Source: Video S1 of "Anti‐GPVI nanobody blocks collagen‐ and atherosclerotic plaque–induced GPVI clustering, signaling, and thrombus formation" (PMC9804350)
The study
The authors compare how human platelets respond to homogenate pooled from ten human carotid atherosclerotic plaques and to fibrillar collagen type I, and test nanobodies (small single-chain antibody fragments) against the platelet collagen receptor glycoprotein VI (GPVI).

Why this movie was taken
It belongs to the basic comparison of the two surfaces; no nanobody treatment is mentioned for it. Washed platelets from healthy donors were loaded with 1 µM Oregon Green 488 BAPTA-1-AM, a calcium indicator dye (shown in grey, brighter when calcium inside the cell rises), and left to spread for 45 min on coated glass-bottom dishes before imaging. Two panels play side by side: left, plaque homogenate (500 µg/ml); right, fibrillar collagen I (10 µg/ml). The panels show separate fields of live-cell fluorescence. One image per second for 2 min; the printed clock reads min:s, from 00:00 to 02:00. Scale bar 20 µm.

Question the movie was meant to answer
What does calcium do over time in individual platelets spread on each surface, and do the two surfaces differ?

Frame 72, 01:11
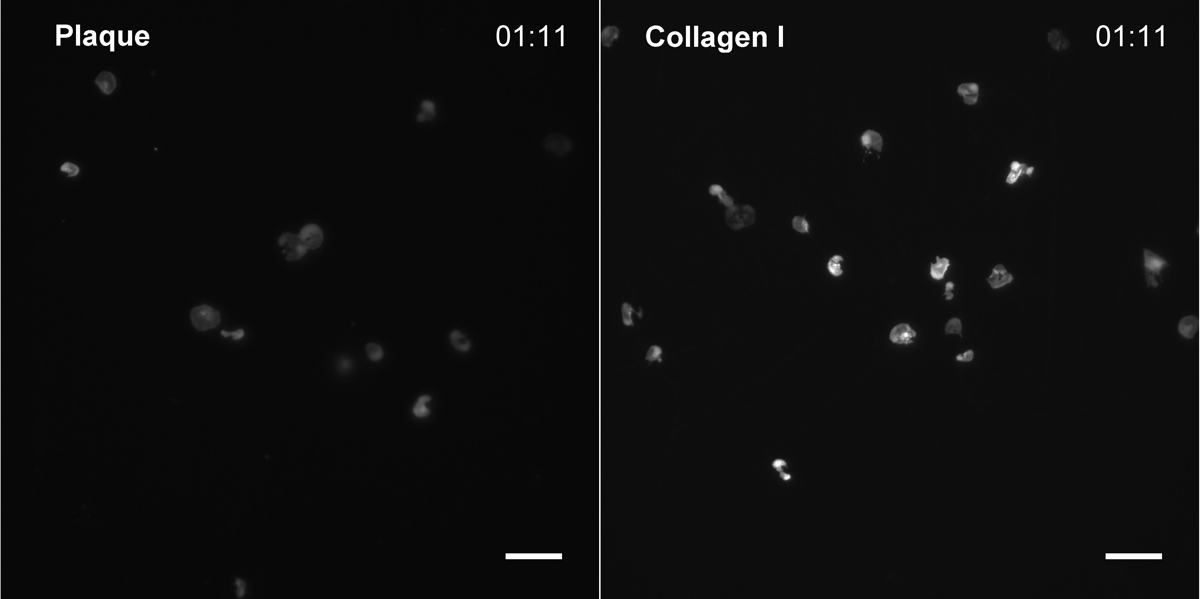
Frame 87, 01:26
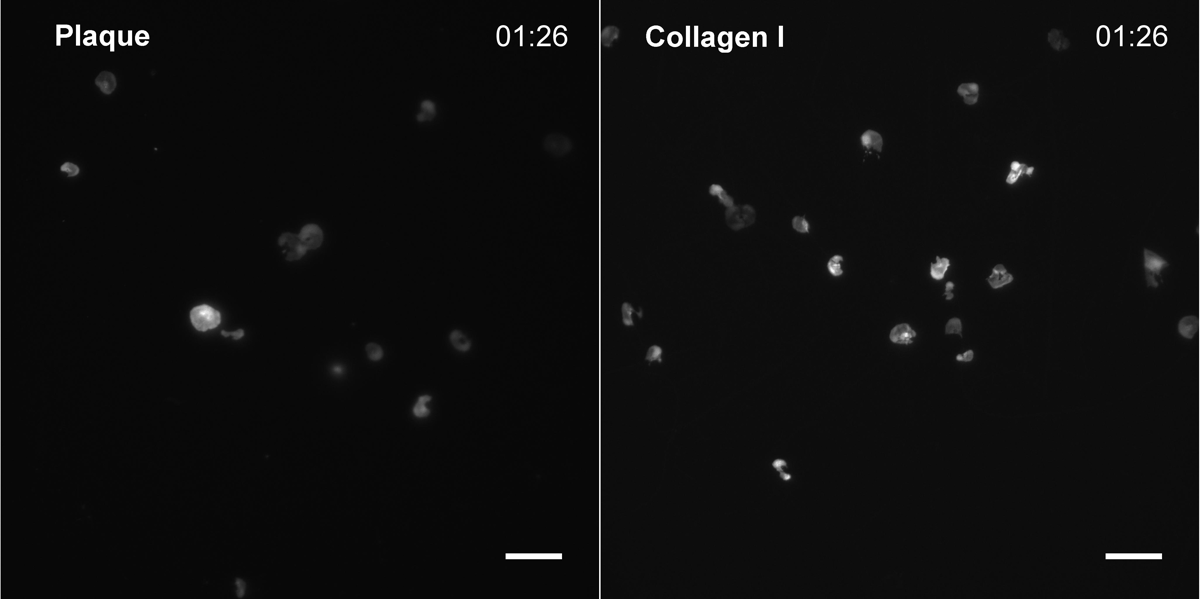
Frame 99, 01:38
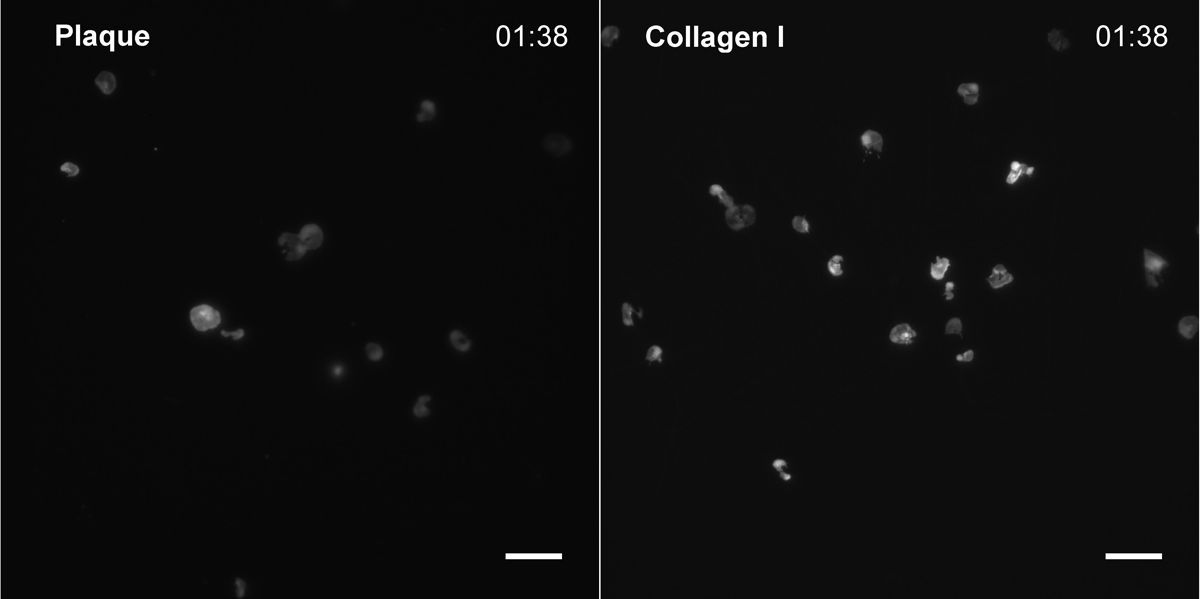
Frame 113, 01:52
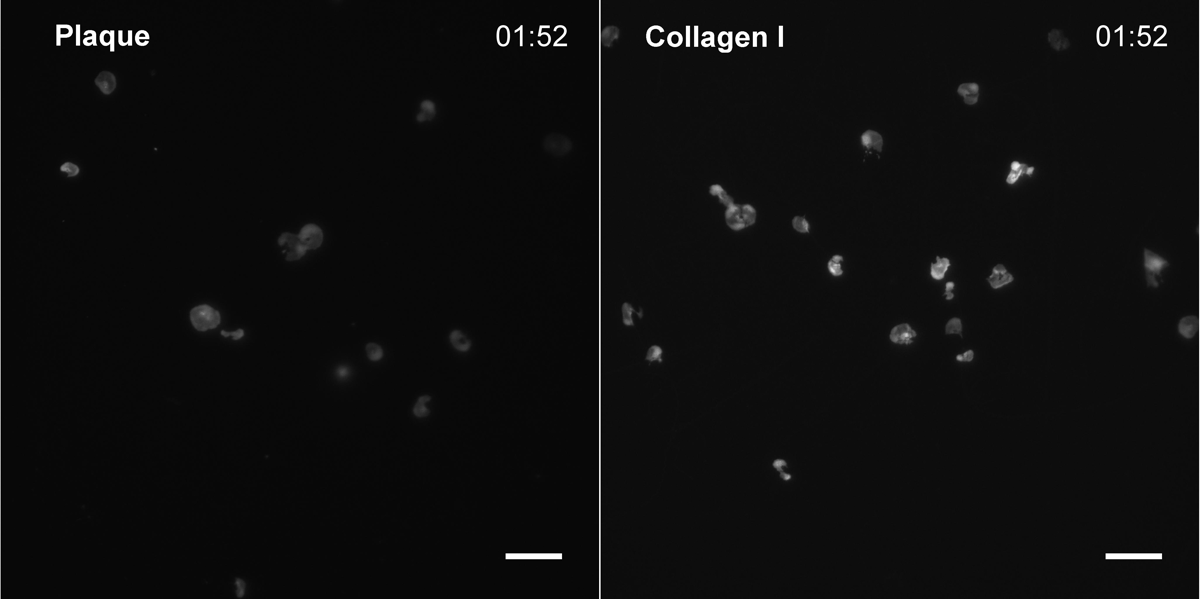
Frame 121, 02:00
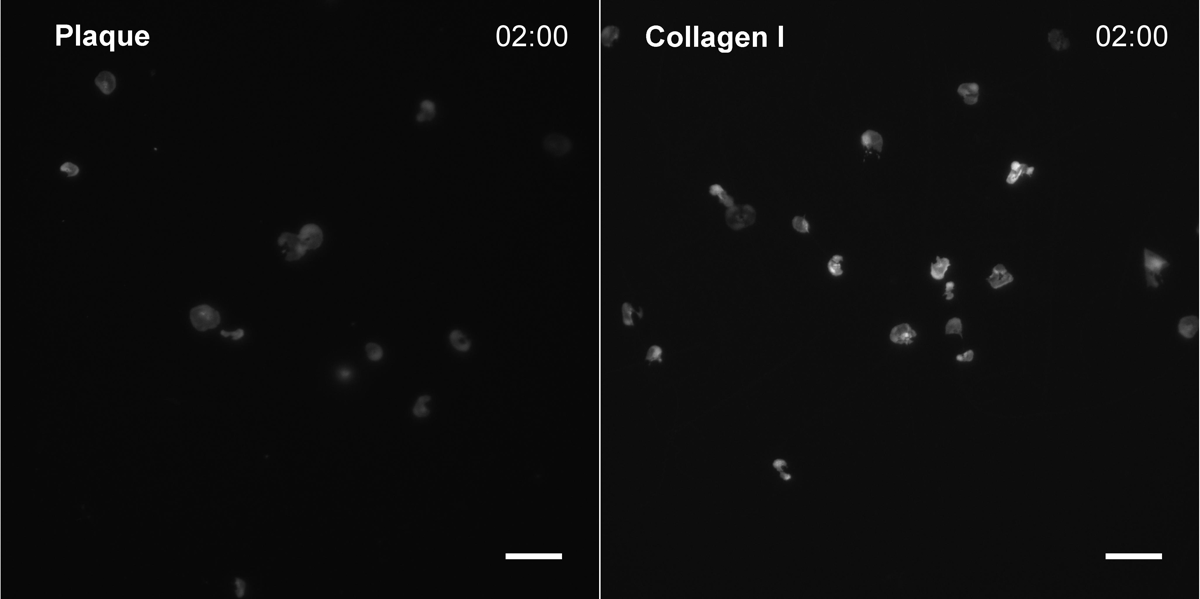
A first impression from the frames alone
Calcium pattern may follow how a platelet has spread more than which surface it sits on. Seen: three dim, flat, rounded or C-shaped platelets, two on plaque and one on collagen, share one pattern. Each rises within about a second or a short foot, stays raised or re-spikes for about 17-26 s, then drops within about 2-3 s almost to rest (C-shaped cell about 01:28-01:30, round plaque cell 01:49-01:52, round collagen cell 01:53-01:55). Several compact, notched or lobed collagen cells instead clear smoothly over about a minute or more. Inference: the apparent surface difference could partly reflect a different mix of spread shapes. A flat cell has more membrane pump per volume, and less contact with fibres could let IP3 fall sharply. A shared on-off programme across surfaces is not explained by the background. Only three cells support it.

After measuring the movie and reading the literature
Platelet shape does not cleanly set calcium pulses
Three dim platelets on two surfaces do show short calcium pulses that end abruptly, but other platelets of similar or opposite shape in the same movie break the rule, so these few cells give no good reason to think shape sets the pattern.

The test this idea needs, shape against calcium timing in many cells blind to surface, cannot be run on one field per surface. The small version possible here found no relation, with low power.

The first reader saw three dim platelets, two on plaque and one on collagen, with short calcium pulses that stop abruptly, and proposed that spread shape rather than surface sets the pattern. The pulses are real. I traced 32 regions and timed the ten clearest sharp rises. The three named cells stay above half-peak until 17-25 s after onset and fall from half to a fifth of peak in 2-3 s. Bleaching, clipping or identical frames do not produce this. But only two of the three are broadly spread (about 81 um2, against 37 um2), and their jaggedness differs.

Of the seven other timed cells, three break the rule. A C-shaped collagen cell resembling the plaque C-shaped cell falls in 20 s, not 3 s. A fairly round collagen cell, third largest, has the slowest completed fall, 35 s. The smallest, angular collagen cell falls in 5 s. A threshold scan added a compact collagen cell with a weak 7 s pulse. Across ten cells, area predicts neither fall, duration nor raggedness (p 0.25-0.70). A true correlation of 0.7 would be missed four times in ten, so the strict rule fails but a tendency is not excluded.

Some evidence runs the other way. The two largest cells fall fastest (p 0.044, post hoc). Surface does about as well: both plaque cells fall fast and six of eight collagen cells slowly (p 0.067). Dimmer cells are more ragged (rho -0.81), perhaps through less dye buffering, but this fades without clipped pixels. The named cells are also the three latest, and later pulses are shorter. Mechanism is untested throughout.

The paper makes the short pulses look ordinary: average spikes last about 19 s on plaque and 22 s on collagen, with no significant difference (n=7). The slow collagen cells here are longer than those averages. Over 95% of platelets score as fully spread on both coatings. In the text, figures and supplement read, shape is not tested against calcium.

Mixed transient, ragged and sustained signals among platelets are established, with volume already suggested as a cause (PMC8608364). Known variety, seen in a few cells, is the likeliest account. What is left is whether very large platelets end pulses faster; two cells cannot decide that.

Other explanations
1. Dye load or cytosol thickness (about 0.15; may act with the best explanation). FOR: dimmer cells are more ragged (rho -0.81, p 0.005); high-affinity dye buffers and slows calcium signals (established knowledge). AGAINST: brightness does not predict fall time (p 0.11; collagen only rho 0.10), and the raggedness link drops to -0.33 without clipped pixels, a test that also changes the brightness values. Thickness, dye and resting calcium are inseparable here.
2. Spread size or shape matters, as proposed (about 0.10). FOR: 2 of 2 cells of about 81 um2 fall in 2-3 s. AGAINST: three of the seven other timed cells, plus weak cell 35, and no correlation (low power). One round cell with slow decay, the stated type of refuter, is present.
3. Surface matters (about 0.10). FOR: 2 of 2 timed plaque cells fall fast and 6 of 8 collagen cells slowly; exact p 0.067. AGAINST: 2 of 8 collagen cells fall fast; two plaque cells start bright and decline over the movie (labels 9, 11small); the paper finds no significant difference (n=7).
4. Display or timing artefact (contributory only). Clipping reaches 18% of pixels at peak in collagen cells but the slow falls persist on unclipped pixels. Later onset goes with shorter duration (rho -0.75, p 0.01), so truncation or time in the movie could bias durations; the three named cells are the three latest.

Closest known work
Nearest opened: PMC8608364, a review. Same: single transients, ragged spiking and sustained rises differ between individual platelets, with platelet volume named as a possible cause. Differs: no test of spread shape or of plaque against collagen in the passages read. Left as new: only an untested idea that very large flat cells end pulses faster.
PMC3752459 (opened): a single-platelet calcium trace with ADP on fibrinogen and a stochastic model. Differs: agonist, no shape analysis in the passages read.
PMC9804350 (source, opened): same assay, experiment averages only.
PMC2278821 and PMC2581995: tried, not in the open collection; known only as cited.
Pallini 2021 (source of the analysis code, cited): not found by search, not read.
PMC5347898, PMC7901536, PMC5838801 (opened; no match for the calcium words), PMC7034533 (opened; spreading but no single-cell calcium timing in passages read).
PMC11144119 (not opened): platelet size and calcium with an ionophore.

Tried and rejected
Circularity, solidity, eccentricity and peak size against time above half-peak: none significant. Resting brightness against fall time: not significant. Bleaching, identical frames and clipping as full explanations: rejected. Late onset against short duration (rho -0.75, p 0.01): not rejected, an unresolved confound. The same measurement resolves falls from 2 to 35 s, so it can see both kinds, but ten cells cannot rule out a moderate shape effect.

